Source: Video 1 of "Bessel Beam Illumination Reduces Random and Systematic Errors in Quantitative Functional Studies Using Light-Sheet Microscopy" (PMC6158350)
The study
The authors image the brains of living zebrafish larvae by light-sheet microscopy, illuminating the same planes with either a conventional Gaussian beam or a Bessel beam, and compare the fluorescence recordings.

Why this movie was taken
It is the raw Gaussian-beam time lapse used as input for the paper's method of mapping fluorescence changes over time. It shows one transverse plane (the authors' term) of a 5 dpf Tg(elavl3:H2B-GCaMP6s) larva. All neurons express the calcium sensor GCaMP6s in their nuclei (grey, brighter when calcium rises). For this analysis the methods state that tricaine, an anaesthetic that lowers neuronal activity, was in the water. Single panel; the light sheet (488 nm) travels horizontally across the image. Acquisition was at 44 Hz; the movie's own frame interval is not stated, and there is no clock or scale bar.

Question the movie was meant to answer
How does fluorescence across the brain plane behave over time under Gaussian illumination, and where, if anywhere, does it change?

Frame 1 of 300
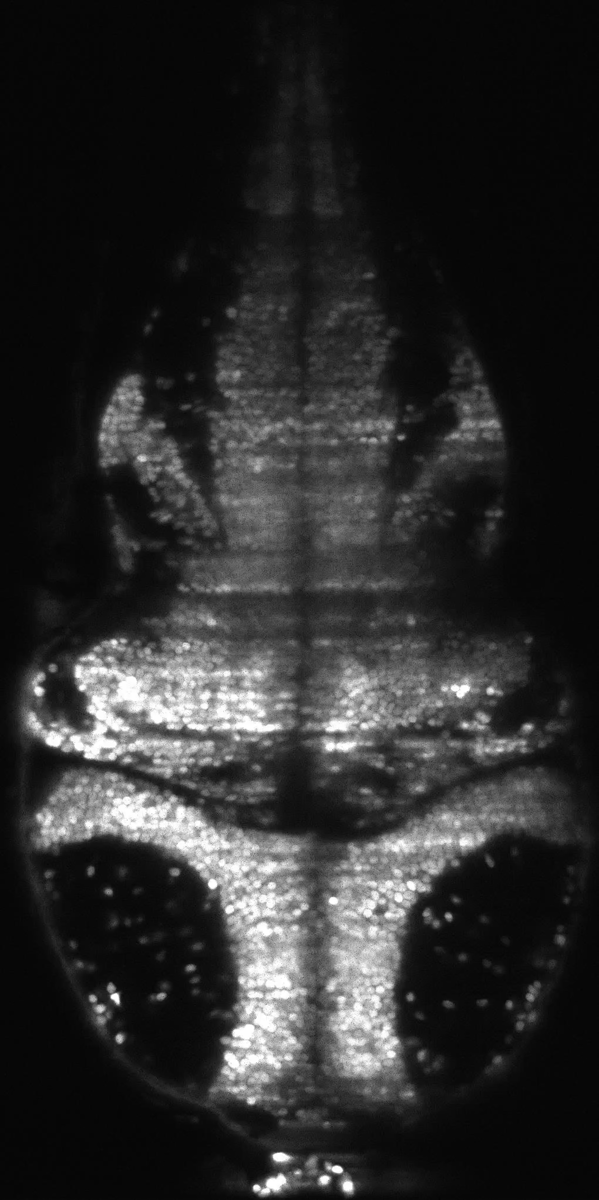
This is the brain of a living 5-day-old zebrafish larva, cut in one plane from the tapering caudal hindbrain through the cerebellum to the paired optic tectum. Because H2B holds GCaMP6s in neuronal nuclei, cell-body layers appear as packed bright dots, while neuropil, where axons and dendrites meet, stays dark. The tectum shows this clearly: dense periventricular neurons border two dark neuropils, in which the scattered nuclei are probably superficial interneurons. A dark cleft separates tectum from cerebellum, and a small, very bright group at the rostral midline may be pineal or habenular.

Normally, spikes open voltage-gated calcium channels, calcium reaches the nucleus, and GCaMP6s brightens; in other work this nuclear signal rises and decays slowly, over seconds. Tricaine blocks voltage-gated sodium channels, so spiking should be reduced. The recording asks whether, and where, fluorescence still changes.

A single frame gives only a baseline. The tectum and cerebellum are brighter than the caudal hindbrain, but expression, cell density, resting calcium and depth could all contribute, so brightness here does not identify active neurons. Bands running across both hemispheres follow the light path, marking uneven illumination by refracting or absorbing tissue; if they flicker, that could mimic synchronous activity in rows of neurons.

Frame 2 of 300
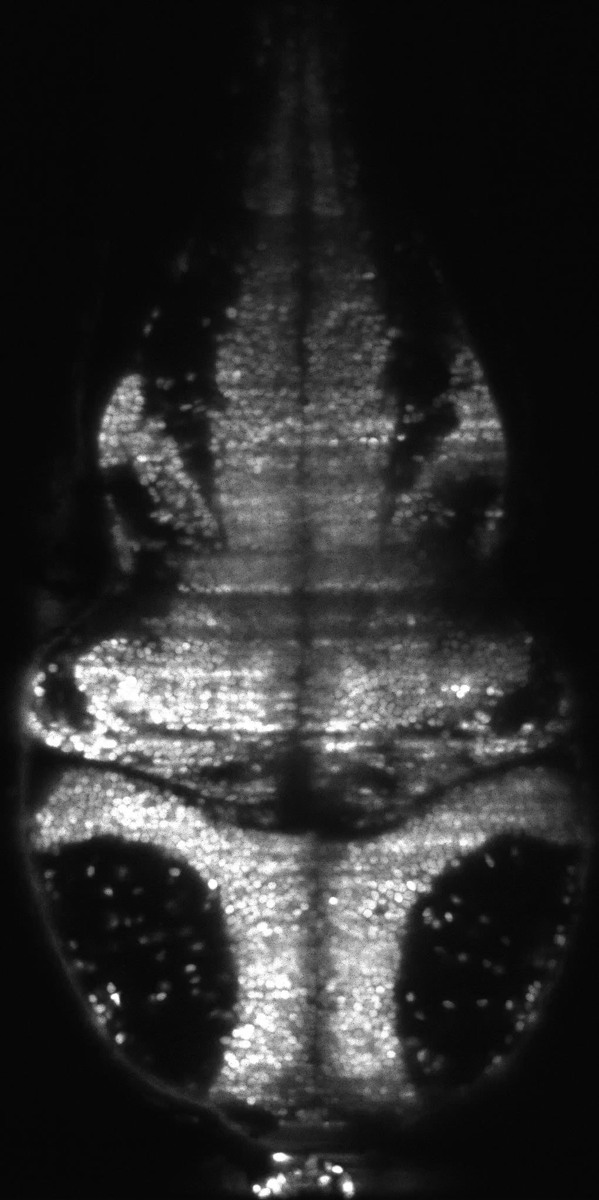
Neurons show no clear calcium response over this interval; what changes is the light reaching them. Nearly every nucleus in the middle hindbrain, on both sides of the midline and in the lateral cell columns, brightens together by about a fifth. The caudal hindbrain and cerebellum gain only a few per cent, while the rostral tectum dims by about 3%. A circuit response should follow cell types or nuclei, and nuclear GCaMP6s could hardly rise in all of them within one short frame. Nuclei keep their positions, so the larva has not visibly moved.

The step probably reflects the start of illumination or exposure, with the first frame not yet evenly lit, so frame 1 is a poor baseline for the hindbrain. Finer rows also differ in how much they brighten, which supports the earlier concern about flicker. In other zebrafish light-sheet recordings, such streaks were attributed to blood cells crossing the sheet and shading the neurons behind them (PMC3620503). Tricaine usually leaves the heart beating, so that could continue here. Activity in a few neurons cannot be excluded from two frames.

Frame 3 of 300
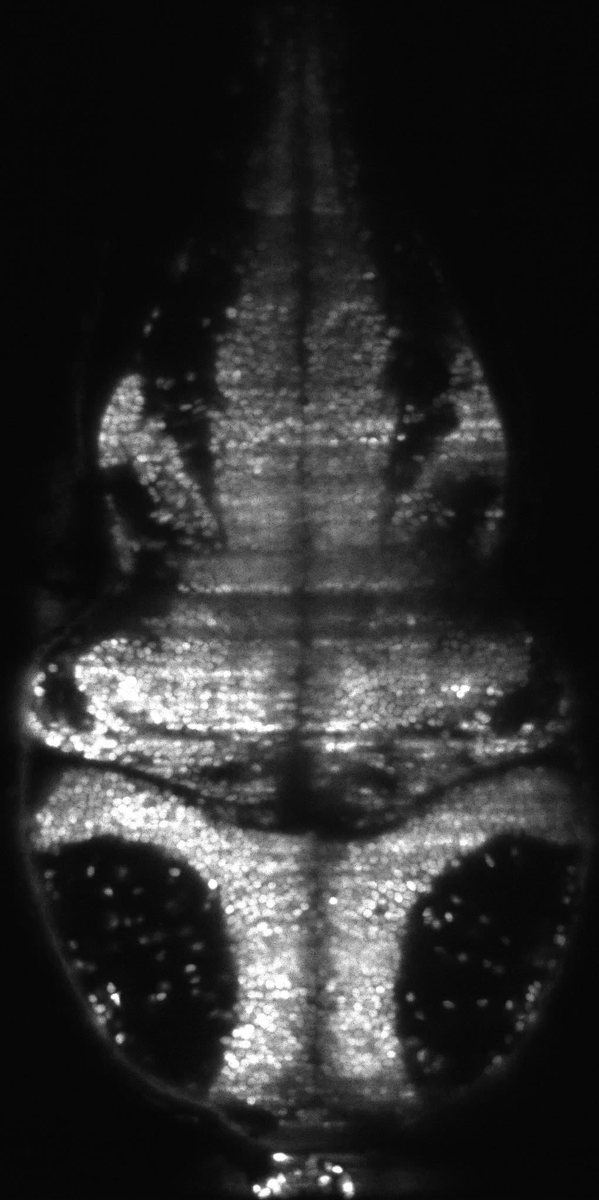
Most neurons show no calcium response over this step: nuclei in the hindbrain, lateral cerebellum and tectum keep their positions and nearly the same brightness. Two groups give a first hint of change. Medial cerebellar cells on both sides of the midline dim by about 2%, and the rostral midline group, possibly pineal or habenular, by about 4%. Falls this small over one frame could still be flicker, since hindbrain rows vary by up to 6%. They are worth following because the medial cerebellar cells share their light path with lateral cells that hardly change, which shading would not readily explain.

The narrow bright row crossing both halves of the rostral hindbrain persists, so whatever shapes the light there is probably stationary tissue rather than moving blood cells. The overall steadiness fits tricaine-suppressed spiking, but does not prove it: nuclear GCaMP6s is slow, and the unknown frame interval may be too short for a transient to develop.

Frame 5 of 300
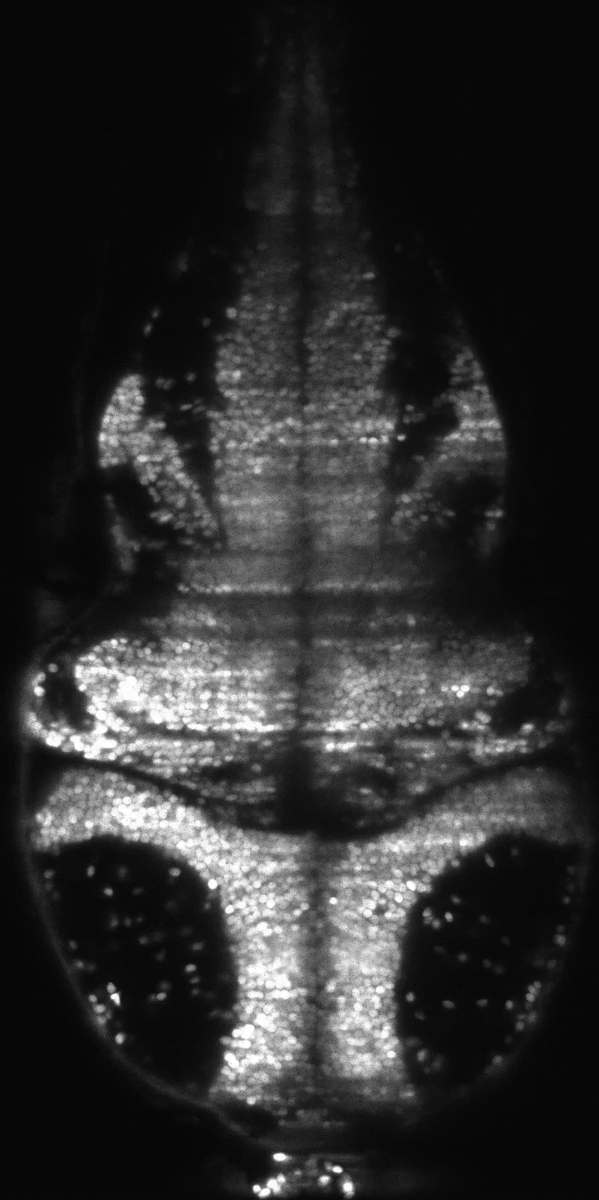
Two groups of neurons are now losing fluorescence. Medial cerebellar cells beside the midline are 8 to 10% dimmer than at frame 2 on both sides, while lateral cerebellar cells in the same rows have lost only 2 to 4%. The rostral midline group has lost about 12%. Because medial and lateral cells lie along one light path, a stripe of light cannot easily account for the difference, so it probably belongs to the cells: falling calcium, or sensor that darkens under the laser more in these cells. Elsewhere the differences are again faint streaks along the light path.

The tectum adds a useful contrast. A few single nuclei, including one at the border of the neuropil and several beside the midline, are much brighter than their neighbours and stay so. Dimmer cells lie next to them in the same row, so more GCaMP6s, higher resting calcium or a nucleus better centred in the plane explains them better than light. Such steadiness does not indicate a new burst of spiking, though a slow nuclear signal could look flat over so few frames.

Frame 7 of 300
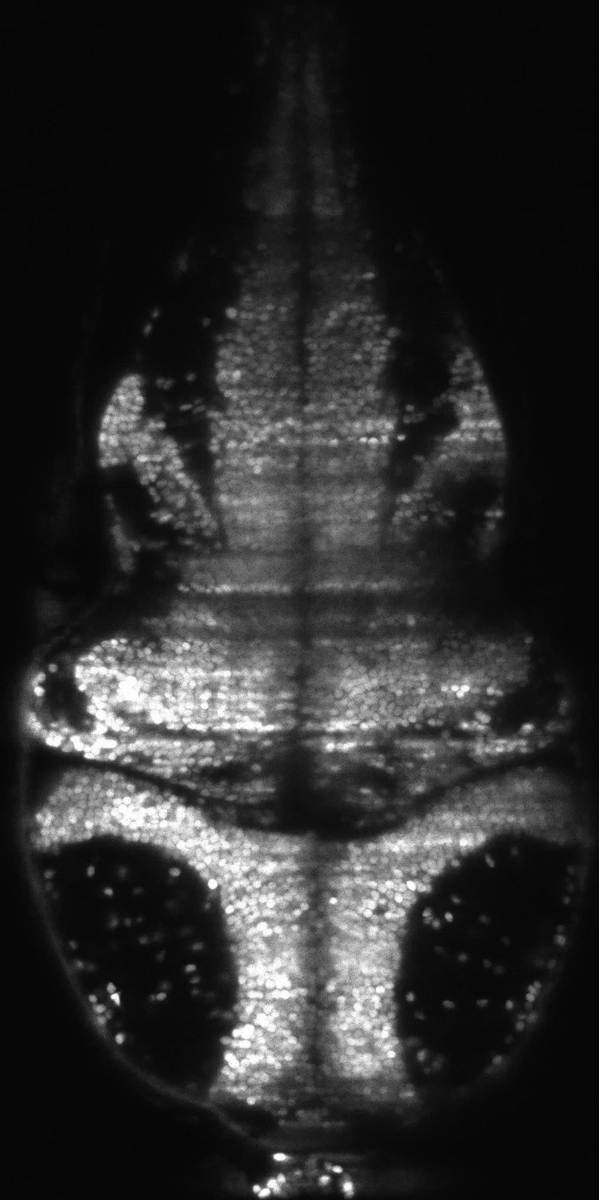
The medial cerebellar cells and the rostral midline group continue to dim, more slowly for the cerebellum: since frame 2 the medial cells have lost about 10% on both sides and the midline group about 16%. Lateral cerebellar cells in the same rows have lost only 2 to 4%, and the bright tectal cells have not begun to decay. This bilateral, regional fall is not what flicker along the light path produces. Calcium relaxing after an earlier or laser-triggered response, or light-driven darkening of the sensor, could each explain it.

The steady dim band at the hindbrain-cerebellum border is different. Nuclei remain faintly visible inside it, so neurons are present, and it crosses the midline along the light path with straight edges. Fixed tissue beside the brain, perhaps a pigment cell or the ear, is therefore probably shading them, although sparser cell bodies could contribute. Likewise, one cerebellar half stays brighter and more striped than the other. Uneven light delivery could explain that difference, so it should not be read as one-sided activity.

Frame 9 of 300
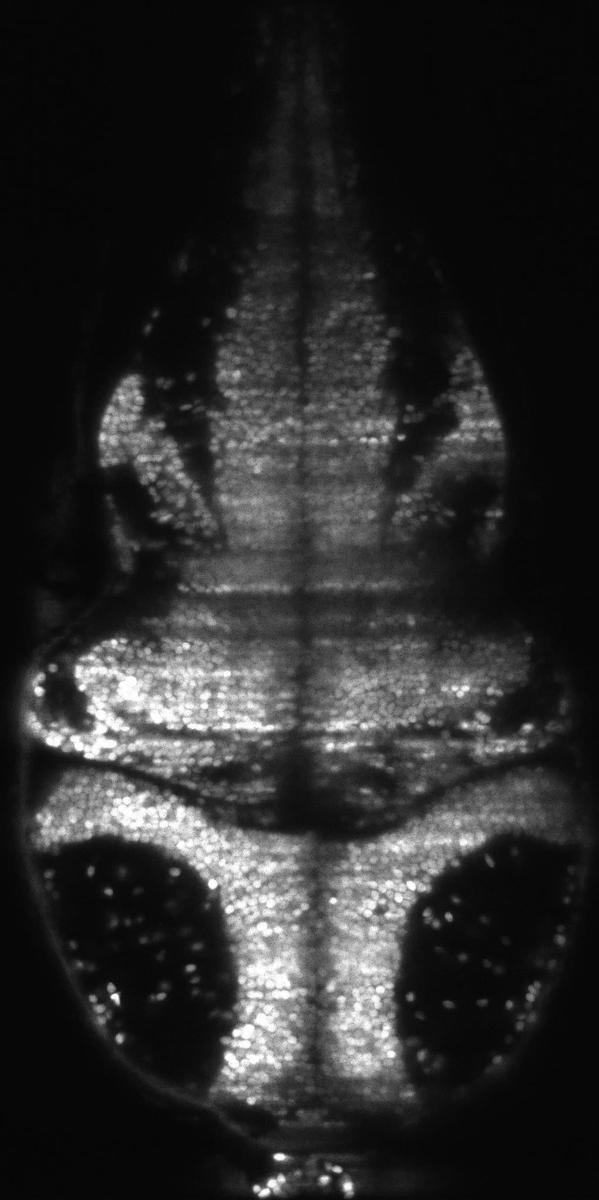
Two processes now overlap. Hindbrain and cerebellar neurons dim together by roughly 2 to 4%, with some hindbrain rows down by 7%, while the tectum hardly changes. So broad a fall across unrelated cell types suggests a change in the light rather than a shared fall in calcium. Beneath it, the regional decline goes on: medial cerebellar cells on both sides are now 13 to 15% below frame 2, against 4 to 6% in lateral cells of the same rows, and the rostral midline group is about 20% down.

The bright single cells in the tectum show no such decay. The dim band at the hindbrain-cerebellum border also stays in place, which supports shading by fixed tissue. Nuclei keep their positions, so neither muscle movement nor heartbeat visibly displaces the brain, and movement out of the plane is a weak explanation for the cerebellar fall. The absence of any rise is compatible with tricaine-suppressed spiking, but this short stretch cannot rule out slow or sparse activity.

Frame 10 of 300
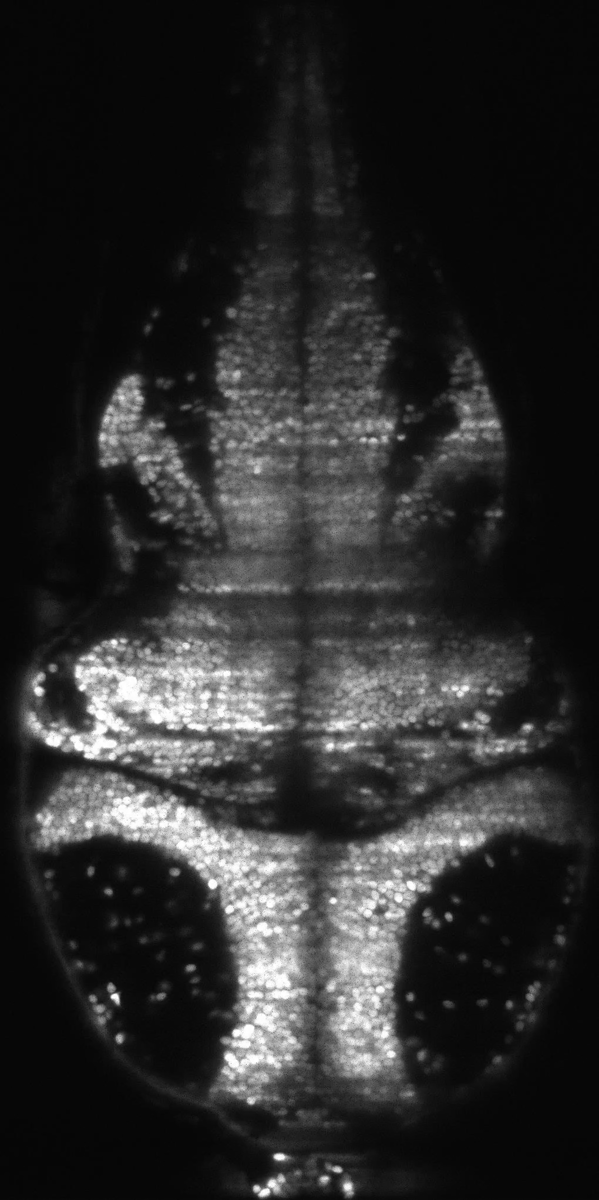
Neurons across the hindbrain brighten together by 2 to 6% in one frame, and the cerebellum by about 1 to 2%, undoing much of the previous dimming; the tectum stays level or dims slightly. Nuclear GCaMP6s should not step up at once in so many cell types, so this is probably a change in the light. The rostral midline group fails to join in and dims further, as expected if its decline is separate from the flicker.

Hindbrain anatomy makes the rows worth a second look. In other work, hindbrain neurons repeat in paired segments (rhombomeres) and many project across the midline, so real activity could also appear at matching levels on both sides. Here some rows only one or two nuclei thick gain more than the rest, much thinner than a rhombomere, and they run straight through neighbouring cells without picking out a cell group. Fluctuating light, perhaps from blood cells in the beam's path, remains the better explanation for these rows. Bilateral symmetry alone would be weak evidence of circuit activity in this recording.

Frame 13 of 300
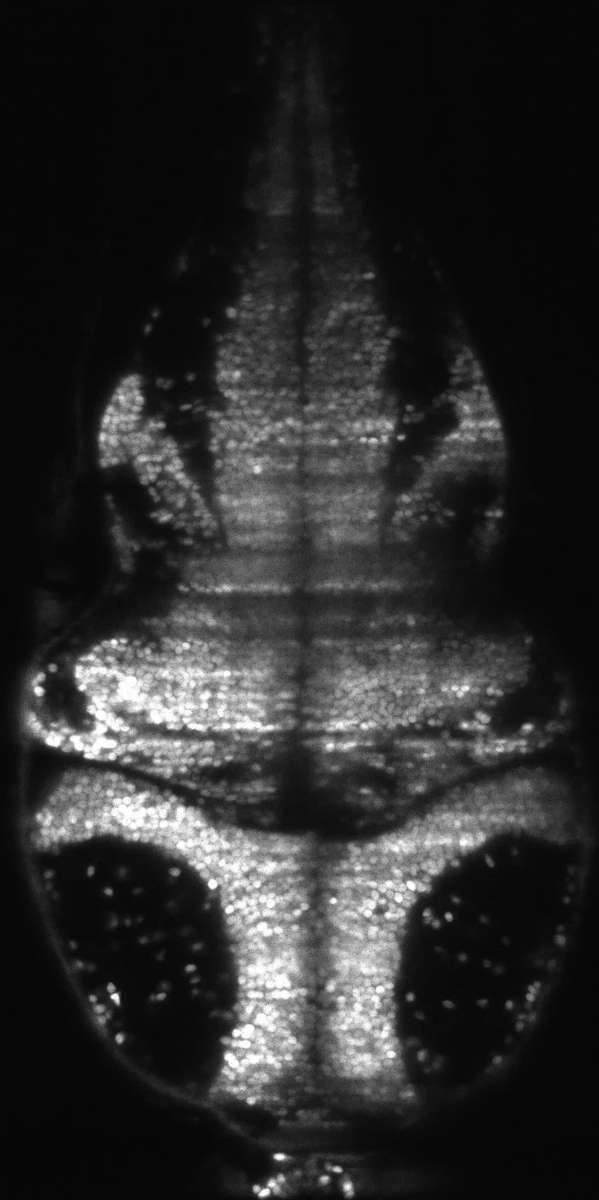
The rostral midline group keeps losing fluorescence, now roughly 30% below frame 2, and medial cerebellar cells stand 13 to 15% down on both sides, while lateral cerebellar cells have lost only 3 to 6%. The bright tectal cells still do not decay. So the fall picks out cell groups rather than rows of light.

One bright rostral hindbrain nucleus near the midline brightens by about a fifth and slips back a little. Nuclei at the same level on both sides of the midline brighten with it by roughly 3 to 15%. Because they share its light path, a moving ray explains the change better than a burst in one cell. Nuclear GCaMP6s in other work rises and falls over seconds, so the unknown frame interval limits any firmer reading.

A small group of hindbrain nuclei at the lateral edge of one cell column stays much brighter than the rest of its row. Light striping may exaggerate the contrast, but the discrete nuclei suggest that cell properties, such as sensor level, resting calcium or focus, also contribute. Their steadiness gives no evidence of renewed firing.

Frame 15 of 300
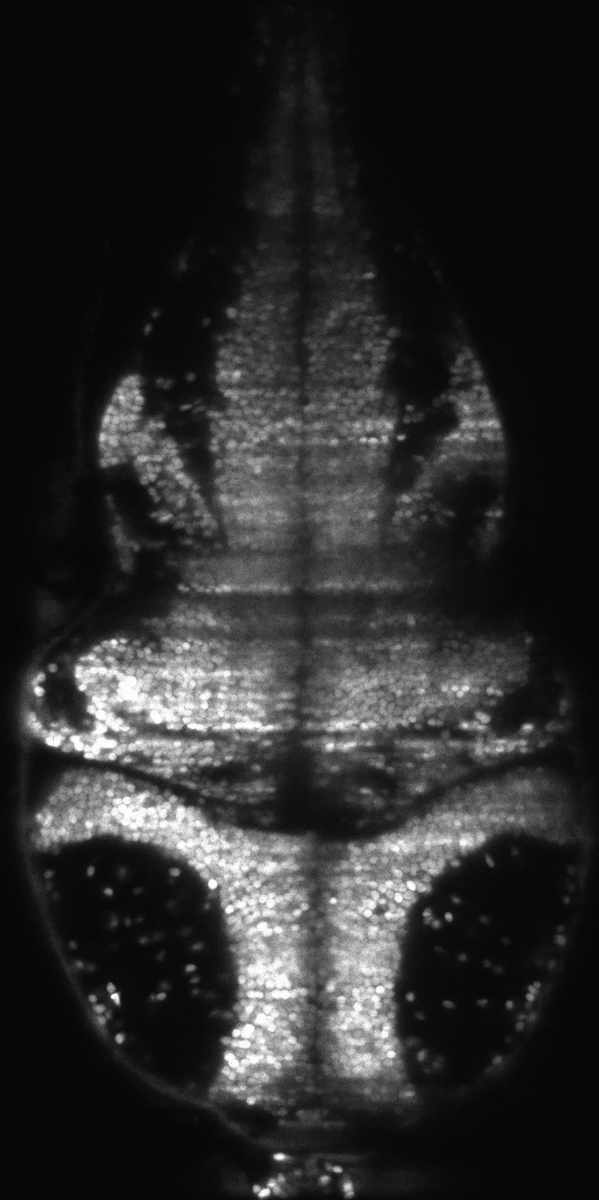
Neurons show no isolated calcium event here, although one rostral hindbrain nucleus beside the midline catches the eye by losing about a fifth of its fluorescence without moving. Most nuclei in its row on both sides of the midline fall in the same two frames, commonly by 8 to 15%, so the cell is not acting alone. A narrow ray of light, bent by a blood cell or other tissue, has probably moved off the row, with the brightest, best-lit nucleus showing it most. Falling calcium is less likely: in other work H2B-GCaMP6s decays with a time of 3.5 to 4.1 s (PMC8154985), so if frames are 1/44 s apart the drop is far too fast.

The lasting change lies elsewhere. The rostral midline group has now lost about a third of its fluorescence since frame 2, and medial cerebellar cells 15 to 18%, against 4 to 7% in lateral cells of the same rows. The tectum has lost only a few per cent and its bright single cells remain.

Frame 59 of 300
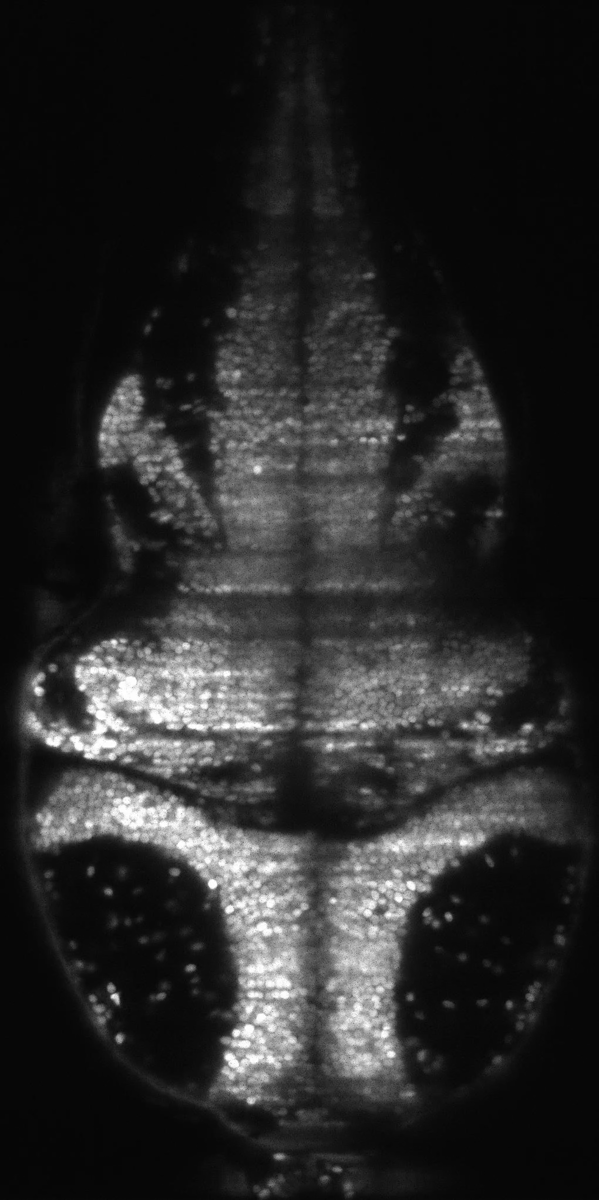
The tectum gives the clearest sign that changing light can imitate neural activity. From about frame 32 to 62 a bright front about one nucleus thick passes over stationary periventricular neurons in both tectal halves, drifting rostrally by about seven nuclei. When it crosses one neuropil nucleus, that cell dims, flashes to about twice its brightness for two frames, dims again and recovers. A bright core flanked by dark margins suggests a moving object, probably a blood cell, focusing the sheet like a small lens. A rostral hindbrain nucleus beside the midline brightens again by a third, and most nuclei in its row on both sides rise with it, so moving light explains that too.

The regional decline has almost levelled off in the medial cerebellum, 22 to 24% below frame 2 on both sides, against 6 to 10% laterally. The rostral midline group, possibly pineal or habenular, has lost over 60%. Stationary nuclei and unequal losses within one light path argue against shading, defocus or uniform bleaching. If frames are 1/44 s apart, the fall is also faster than the 3.5 to 4.1 s decay of H2B-GCaMP6s (PMC8154985). Either frames are further apart and calcium fell, or the laser darkened the sensor in these cells.

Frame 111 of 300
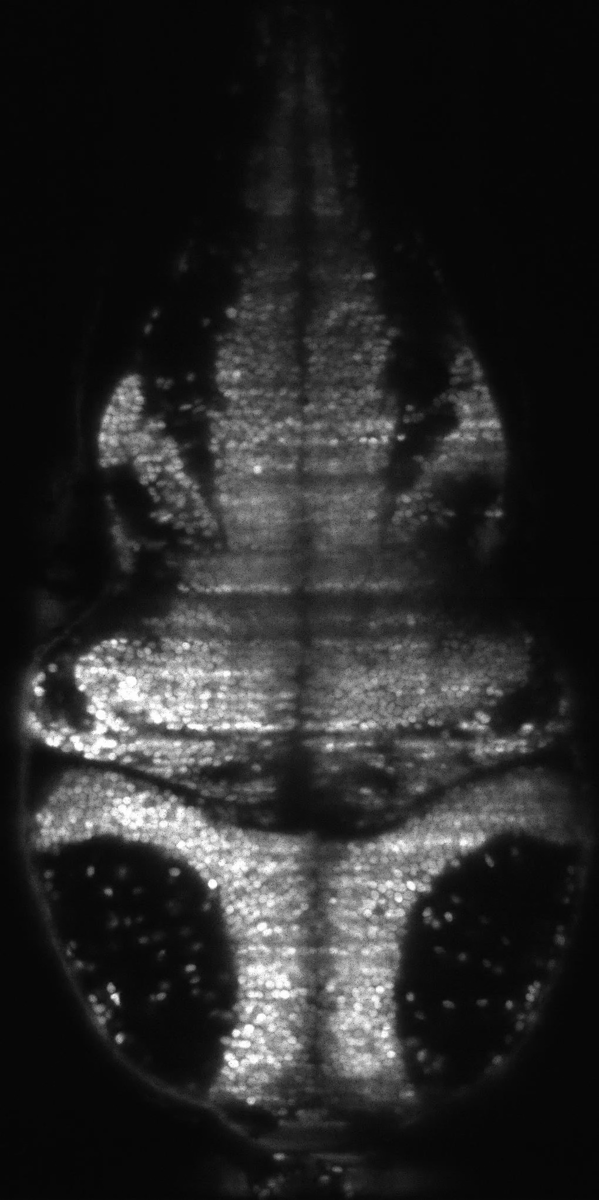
Neurons in the hindbrain, cerebellum and tectum enter no new calcium state in this interval. The medial cerebellar cells have reached a plateau, losing only a further 1 to 2%, while the rostral midline group still creeps down, to 30% of its frame 2 signal. The tectum fades slightly as a whole.

Moving light is easiest to read here. Around frames 88 to 98 a thin dark shadow sweeps rostrally along the tectum on both sides in about ten frames. Bright fronts follow, drifting rostrally by about five nuclei before frame 111, while the nuclei stay in place and each brightens only as a front reaches it. In the rostral hindbrain, faint streaks drift the other way, caudally. A wave of calcium would be unlikely to keep such straight fronts across the midline; blood cells travelling in different vessels beside the brain would readily give different speeds and opposite directions, although no blood cell is seen.

The very bright nucleus at the tectal neuropil border has not decayed. That favours a stable cell property, such as sensor level, over a recent burst, but if frames are 1/44 s apart, only about 2.5 s have passed, too little to exclude slow nuclear decay.

